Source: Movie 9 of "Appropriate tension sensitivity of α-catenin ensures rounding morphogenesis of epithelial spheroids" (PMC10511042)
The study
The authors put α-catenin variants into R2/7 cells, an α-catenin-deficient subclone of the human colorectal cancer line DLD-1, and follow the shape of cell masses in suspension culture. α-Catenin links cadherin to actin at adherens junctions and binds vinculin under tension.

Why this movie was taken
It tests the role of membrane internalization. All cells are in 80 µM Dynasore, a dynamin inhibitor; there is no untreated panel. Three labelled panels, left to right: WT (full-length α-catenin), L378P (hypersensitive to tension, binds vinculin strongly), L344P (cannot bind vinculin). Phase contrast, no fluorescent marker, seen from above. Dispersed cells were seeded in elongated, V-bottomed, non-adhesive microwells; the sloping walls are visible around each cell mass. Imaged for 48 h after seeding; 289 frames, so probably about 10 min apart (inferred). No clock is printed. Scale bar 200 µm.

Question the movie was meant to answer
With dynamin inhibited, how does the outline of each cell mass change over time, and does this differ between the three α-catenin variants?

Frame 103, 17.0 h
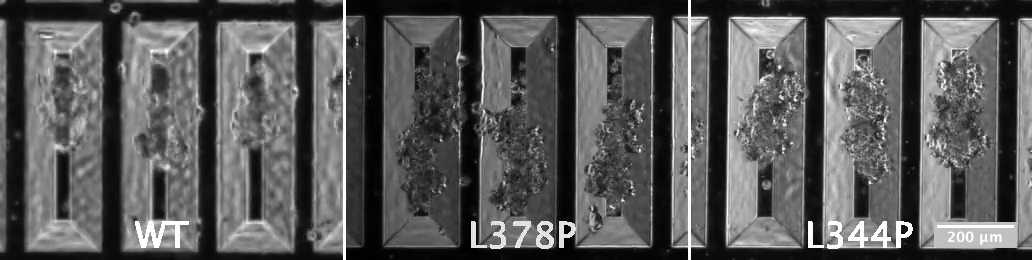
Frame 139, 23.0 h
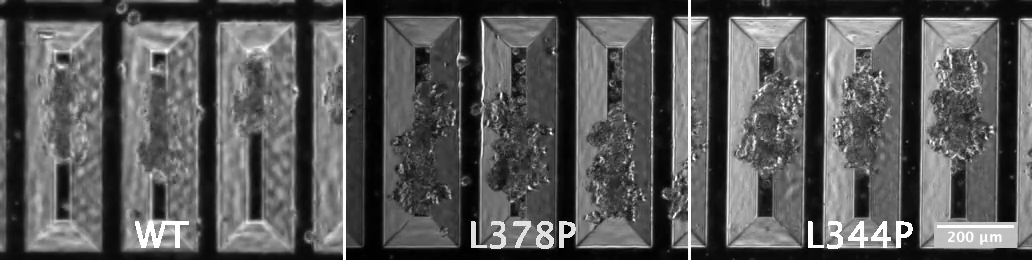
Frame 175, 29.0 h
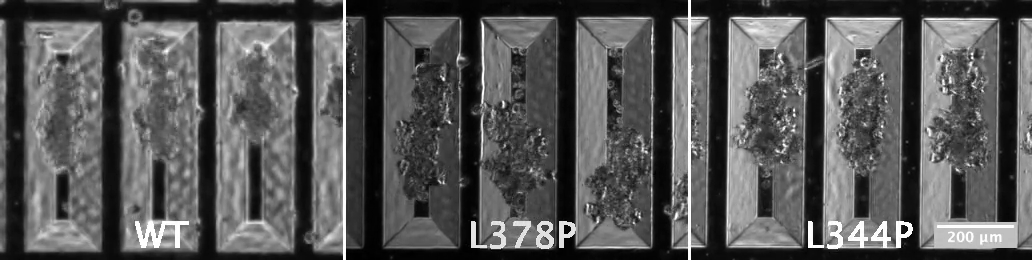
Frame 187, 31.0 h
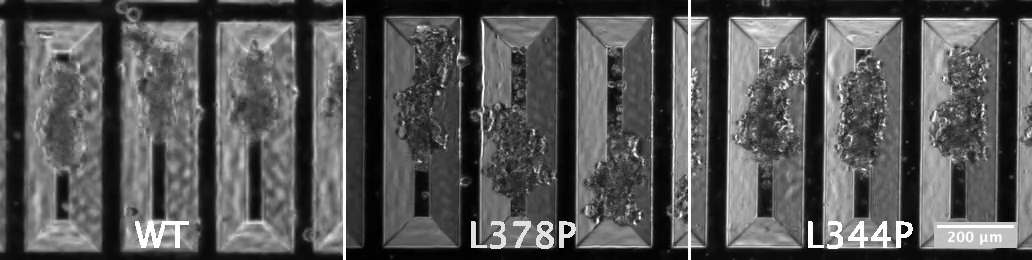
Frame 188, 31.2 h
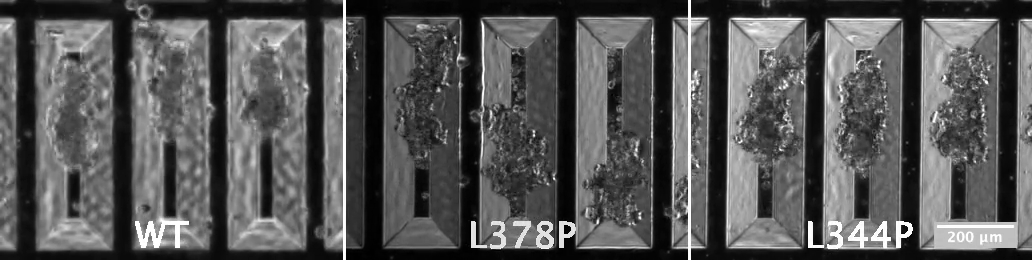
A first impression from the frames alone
A WT mass lengthens and narrows along its groove for more than a day after its early contraction. Seen: the left WT mass is shortest (about 200 µm) at 12-13 h. It then lengthens to roughly 290 µm by 40 h and looks slimmer at 45-47 h than at 17 h. Surface tension alone would round it, so this is more than stalled rounding. Inference: three causes are possible. Tension may fall so the tissue sags along the V-groove, cell division may add material that the groove channels lengthwise, or cells may exchange neighbours along one axis. If tension decays, Dynasore would impair holding the contraction rather than starting it. Only one WT mass shows this clearly.

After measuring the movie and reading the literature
One drug-treated cell mass slowly lengthens after contracting
In one of nine masses kept in a dynamin inhibitor, a cell mass that had pulled together by about 12 h crept out along its groove to roughly one and a half times its shortest length by 47 h, gaining area rather than steadily narrowing; the other eight did not become clearly more elongated, and the cause could not be tested.

What could not be tested comes first: there is no side view, no nuclear label, no division blocker and no second movie of wild-type cells in Dynasore, so no cause is shown. The count also speaks against a general effect. Of nine masses measured, one, the left wild-type mass, became clearly more elongated between 17 and 47 h.

In that mass the lengthening is real. Covered groove is shortest at 12.3 h (207 µm) and reaches 249 µm at 17 h, 284 at 29 h, 296 at 40 h and about 311 at 47.5 h. A motion-based outline gives 235 to 328 µm and aspect ratio 1.8 to 2.6, with a pause between about 29 and 40 h. The stage jump at frame 187/188 was corrected and there is no other drift that matters.

Lasting narrowing is not seen. Maximum width falls only between 12 and 17 h. Afterwards mean width is 95-106 µm while projected area rises 36%.

The early stage looks like a fold coming undone: a dark lump on the left wall at 11.5-14 h is gone by 16 h as the upper end reaches back along the groove. The authors report that wild-type masses under another dynamin inhibitor bend, cannot hold the bend and elongate again. That reopening is much faster, so only this stage resembles it. Circularity also rises and falls in untreated masses during this window.

For the later creep, ordinary growth is a candidate. Area rises in the other two wild-type masses (22-25%), in three L344P masses (11-34%), and by about 30% in three untreated wild-type spheroids, read by hand. But none of these five treated masses clearly gained aspect ratio, and one grew 34% without doing so. The groove therefore does not by itself turn growth into length. L378P masses did not gain area at the stricter threshold. Flattening at constant volume remains open, particularly as this mass gained the most area. Blebbistatin-treated wild-type masses stay round, which argues weakly against loss of myosin tension.

The published mean circularity for 48 Dynasore-treated wild-type masses is almost flat from about 18 h, so marked re-elongation is not the average behaviour. The figures viewed plot no length or area.

The finding stands as one real lengthening in one well, probably a reopening followed by growth or flattening (40% for growth as the main source). That Dynasore impairs holding a contraction is not established. Side views, nuclei and a division blocker across many wells would decide.

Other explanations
A. Flattening or sagging at about constant volume. For: area rises most in this mass; strain looks spread along it at 16-23 h; height is invisible. Against: the shared area gain in other masses; WT masses under blebbistatin stay round to 48 h, though dynamin was active there, so this is weak evidence. Untested. About 27%.
B. Slow reopening or creep of an incompletely fused fold throughout. For: fold reopening under MiTMAB is reported; the mass is waisted into two lobes at 40-47 h. Against: reported openings take about an hour, this takes 30 h. Untested. About 18%.
C. Active neighbour exchange along one axis. For: aspect ratio 2.0 to 2.6 after 17 h. Against: mean width does not shrink (95 to 100 µm), and 8 of 9 masses do not do it. Untested without nuclei. About 5%.
D. Artefact (stage jump, debris contact, edge visibility). Two measures agree and the jump is corrected; may add 10-20 µm but not the 99 µm advance of the lower edge. About 5%.
E. Other, such as loose cells joining the ends: about 5%. A lone cell or clump does touch the lower end after about 42 h.

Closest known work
Nearest, PMC10511042 (source, opened): same cells, same wells; re-elongation after failed folding with dynamin inhibited. Left as new: a slow, 30 h lengthening in one Dynasore WT mass, with length and area measured.
PMC8550756 (opened, passages): epithelial aggregates elongate slowly and proliferation inhibitors were tested on this; the abstract says proliferation was necessary. Differs: MCF10A in collagen gel, no groove, no dynamin drug.
PMC6308197 (opened, passages): rod microtissues in non-adhesive moulds shorten over 24 h; no later lengthening in the passages read.
PMC5003351 (opened, passages): growth and gravity in low-adhesion round microwells; spherical aggregates.
PMC5993719 (abstract opening only): confinement and division in spheroids.
PMC4396812 (abstract opening only): Dynasore has dynamin-independent effects, limiting any mechanism.
The searches, limited to titles and abstracts, found no paper describing this sequence.

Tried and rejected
General claim that the groove channels growth lengthwise: tested by measuring all nine masses and rejected, since 5 other WT or L344P masses gain area without clearly elongating. Steady narrowing: rejected. Stage jump or drift as the cause: rejected. First motion masks merged the left mass with debris and flicker; replaced. Groove kymographs of mutant wells unquantified because stray cells fill the groove. Automatic areas for Movies 4 and 7 caught halos and lone cells and were not used; Movie 4 sizes are hand-read from a check and approximate. Optical flow is qualitative only.

